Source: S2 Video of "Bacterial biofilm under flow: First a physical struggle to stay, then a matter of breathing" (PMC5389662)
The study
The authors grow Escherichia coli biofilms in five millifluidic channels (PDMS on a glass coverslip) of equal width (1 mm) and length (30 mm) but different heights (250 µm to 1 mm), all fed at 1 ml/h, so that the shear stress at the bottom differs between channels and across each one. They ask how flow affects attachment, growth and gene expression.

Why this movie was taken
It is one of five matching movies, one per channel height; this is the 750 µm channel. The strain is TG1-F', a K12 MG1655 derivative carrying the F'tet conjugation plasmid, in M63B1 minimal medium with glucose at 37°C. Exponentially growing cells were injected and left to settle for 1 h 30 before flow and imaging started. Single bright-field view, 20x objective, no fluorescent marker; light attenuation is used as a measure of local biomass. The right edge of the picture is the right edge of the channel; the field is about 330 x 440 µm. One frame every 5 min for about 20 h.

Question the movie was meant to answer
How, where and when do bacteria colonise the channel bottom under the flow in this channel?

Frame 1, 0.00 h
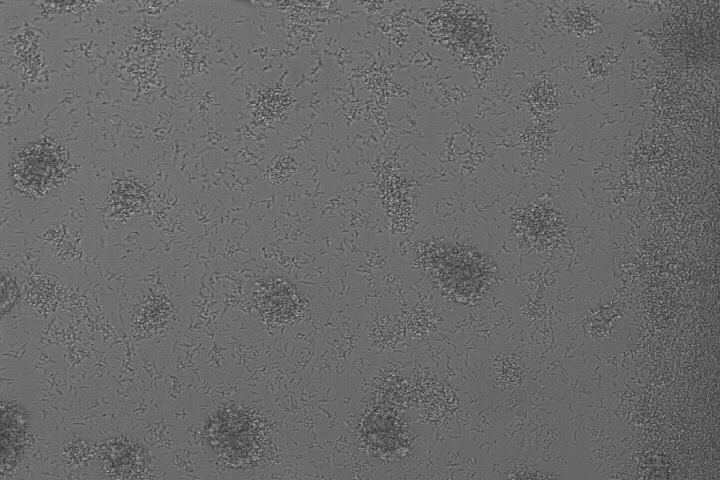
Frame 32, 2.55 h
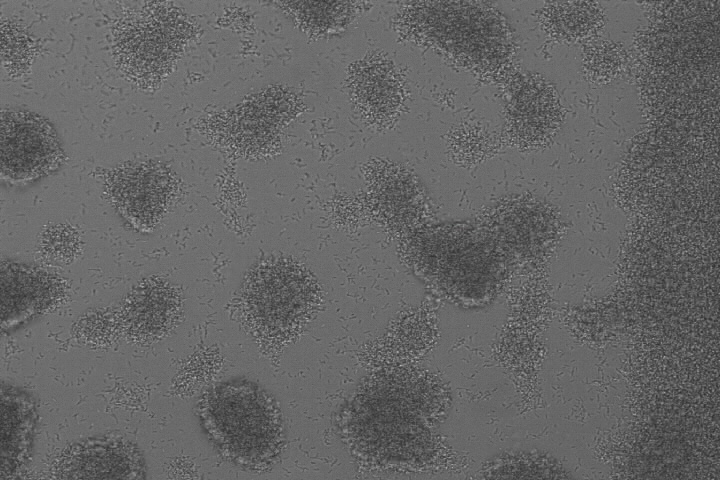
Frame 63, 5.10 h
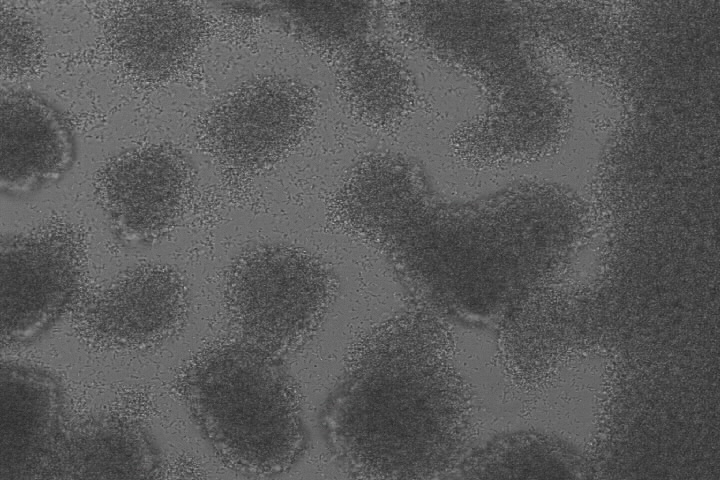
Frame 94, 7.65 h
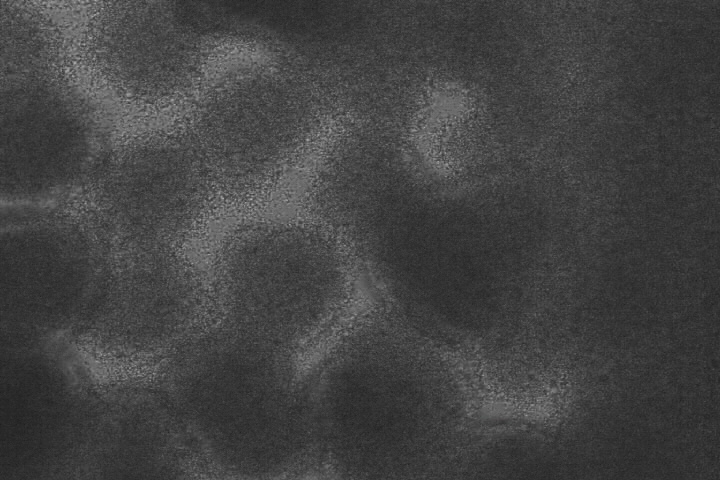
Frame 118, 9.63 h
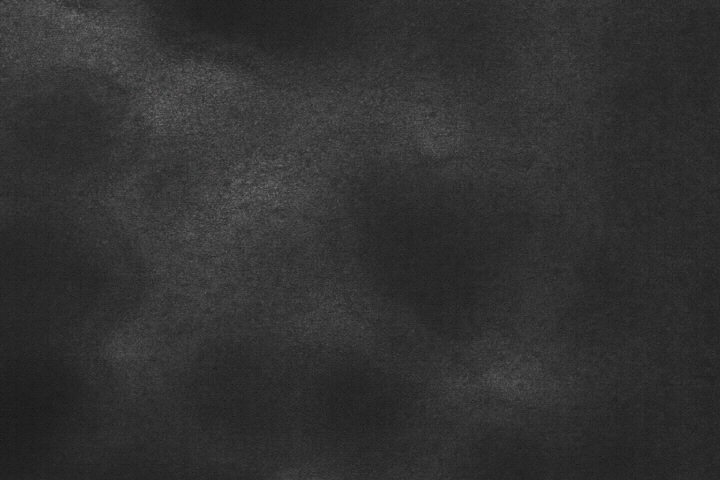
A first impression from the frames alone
Loose cells form open networks that contract into clumps, leaving the glass temporarily emptier. From 0 to about 3 h scattered rods join into open networks that condense into compact clumps and fuse with larger colonies, while single cells between them become fewer although they should be dividing. This looks like coarsening of a cohesive material rather than growth from fixed founders. Retracting F pili, capture of motile cells, or drag rolling weakly held cells into clusters could each do it. The frames do not identify the force.

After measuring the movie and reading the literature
Loose biofilm bacteria gather into clumps, baring glass
In the first hours under gentle flow, loosely attached E. coli carrying a conjugation plasmid gather into clumps that merge, so the glass between them empties for a while although total biomass keeps growing; whether some of the missing cells wash away, and what pulls the rest together, is not known.

What is missing comes first: at one frame per 5 min no loose rod can be followed into a clump, and there is no strain lacking F-pili, motility or adhesins. Cause and force are untested.

What is seen is a reversal. Bacteria dividing where they landed should cover ever more glass. In the 750 um channel occupied area instead climbs to 0.60 at about 1 h, falls to 0.54 at 2.5 h, then exceeds 0.8. It falls in 14 of 20 tiles, rises in 2, and later rises in all 20. Loose objects in open areas drop from 22 to 13 per 1000 um2 and recover. Of 33 clumps at frame 12, 19 share an object with another by frame 30 and none splits. Absorbance meanwhile follows one smooth exponential, and stage drift is below a pixel. By eye, diffuse rods condense and clumps fuse within tens of minutes, shorter than one doubling.

The dip recurs in the 1 mm channel (12 of 16 tiles fall) and weakly at 500 um (9 of 16, with stage drift). The 350 and 250 um channels show none (0 of 16 each), but coverage there is too low for a strong negative. With one movie per height, shear and density cannot be separated.

The best reading, about 0.75, is aggregation of mobile, sticky, weakly attached cells outpacing growth. Loose rods do move or get replaced: corrected 5-min persistence is 0.12, against 0.45 in the 350 um channel. Several measurements do not help it. Separate clumps show no approach before merging; the nominal motion is slightly apart. The strictest threshold shows only growing cores. A single-frame vacated share of 13% shrinks to 9.8% after averaging. The loose cells hold so little absorbance that washing away would go unnoticed, and rods are lost in the 350 um channel. Detachment probably contributes. Drag looks minor: clumps drift about 0.5 um per 5 min against 3.7 um random steps. So gathering is supported, and 'contraction' by a pulling force is not shown.

The paper calls this regime uniform development; its ROI averages hide the redistribution, which falls within its 6-7 h lag. Nothing I read or viewed there reports it. The nearest known work is gonococci on glass, with falling cluster number and a minimum of covered area. E. coli autoaggregation and F-pilus aggregation are also known. What remains new is this case, not a mechanism. Second-scale tracking, F-free and non-motile strains, and two-colour founders would settle it.

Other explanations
1. Detachment of loose cells plus growth of clumps in place: 0.2 as the main cause, likely as a contributor. For: rods are lost in the 350 um channel (dark fraction 0.0192 to 0.0065 in 30 min); vacated pixels in main held only about 0.0004 of a total absorbance of 0.025, so the biomass curve cannot exclude their loss; clump edges growing into contact could give part of the fusion count; no approach was detected. Against: condensation of diffuse rods within tens of minutes.
2. Flow drag rolling cells together: 0.1 as driver. Downstream drift of clumps in frames 1-20 is -0.53+/-0.16 um per 5 min, real but small beside the 3.7 um rms step; 1 mm -0.80+/-0.30, 500 um -0.62+/-0.19 (the last has stage drift). Individual rods were not measured.
3. Pilus retraction: possible, untested.
4. Flagellar motion with passive sticking, or chemotaxis: possible; E. coli autoaggregation needing Ag43 and motility is known. Strain motility not tested here.
5. Segmentation, focus or light artefact: <0.03; low drift, looser thresholds agree, strict one does not show a dip but shows core growth.
Rivals 2-4 are possible forces within the best explanation, so these figures do not sum with it.

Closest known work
NEAREST, opened (passages): PMC4565587, a check. N. gonorrhoeae on glass gather by pili; mean cluster size rises, aggregate number falls, and area fraction passes through a minimum before growth dominates. Same kinetic signature, with 17 replicates. Differs: species, retractile type IV pili. LEFT AS NEW: seeing this signature in an F-plasmid E. coli biofilm founding under flow; mechanism not included.
PMC5056481, opened (passages), a check: E. coli autoaggregation within minutes needs Ag43 and motility, enhanced by AI-2 chemotaxis; no F plasmid in the passages read.
PMC10076315, opened (passages), a check: F-pili drive E. coli aggregation and biofilm; no coalescence time course in the passages read.
PMC9307998, opened (passages), a check: same laboratory, F-plasmid motile and non-motile E. coli in a millifluidic channel; motility delays biofilm; no clump coalescence in the passages read.
PMC5371073, abstract only, a check: F plasmid promotes F-pili-mediated cell-cell interaction.
PMC5822344 and PMC6170782, abstracts only, a check: microcolony rafts; Ag43 adhesion and clonal mixing.

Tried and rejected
Pairwise attraction: none detected in any of the 3 clump-forming movies. Drag as driver: drift small. Biomass budget against detachment: too insensitive. Depletion halo: lower loose density near clumps (frame 19: 0.033 at 5-8 um, 0.061 at 18-40 um), but also present at frame 1 and biased by segmentation near edges. Autocorrelation half-width: 9.8 to 12.2 um, weak; 500 um shows no increase. Local window used for the by-eye example: mean coverage nearly flat (0.259 to 0.279) while sparse fraction rises only from frame 20 on (0.28 to 0.35-0.37); frames 10-18 show no net change in that window, so the early condensation there rests on the images. Frame-linker merge counts dropped because of 100 splits; replaced by time-averaged clump fates. At 500 um, clump number does not fall between frames 12 and 30 (18 to 19, 7 new). Whole-image correlation is dominated by fixed pattern (0.15 at all lags at 250 um); replaced by dark-rod persistence.

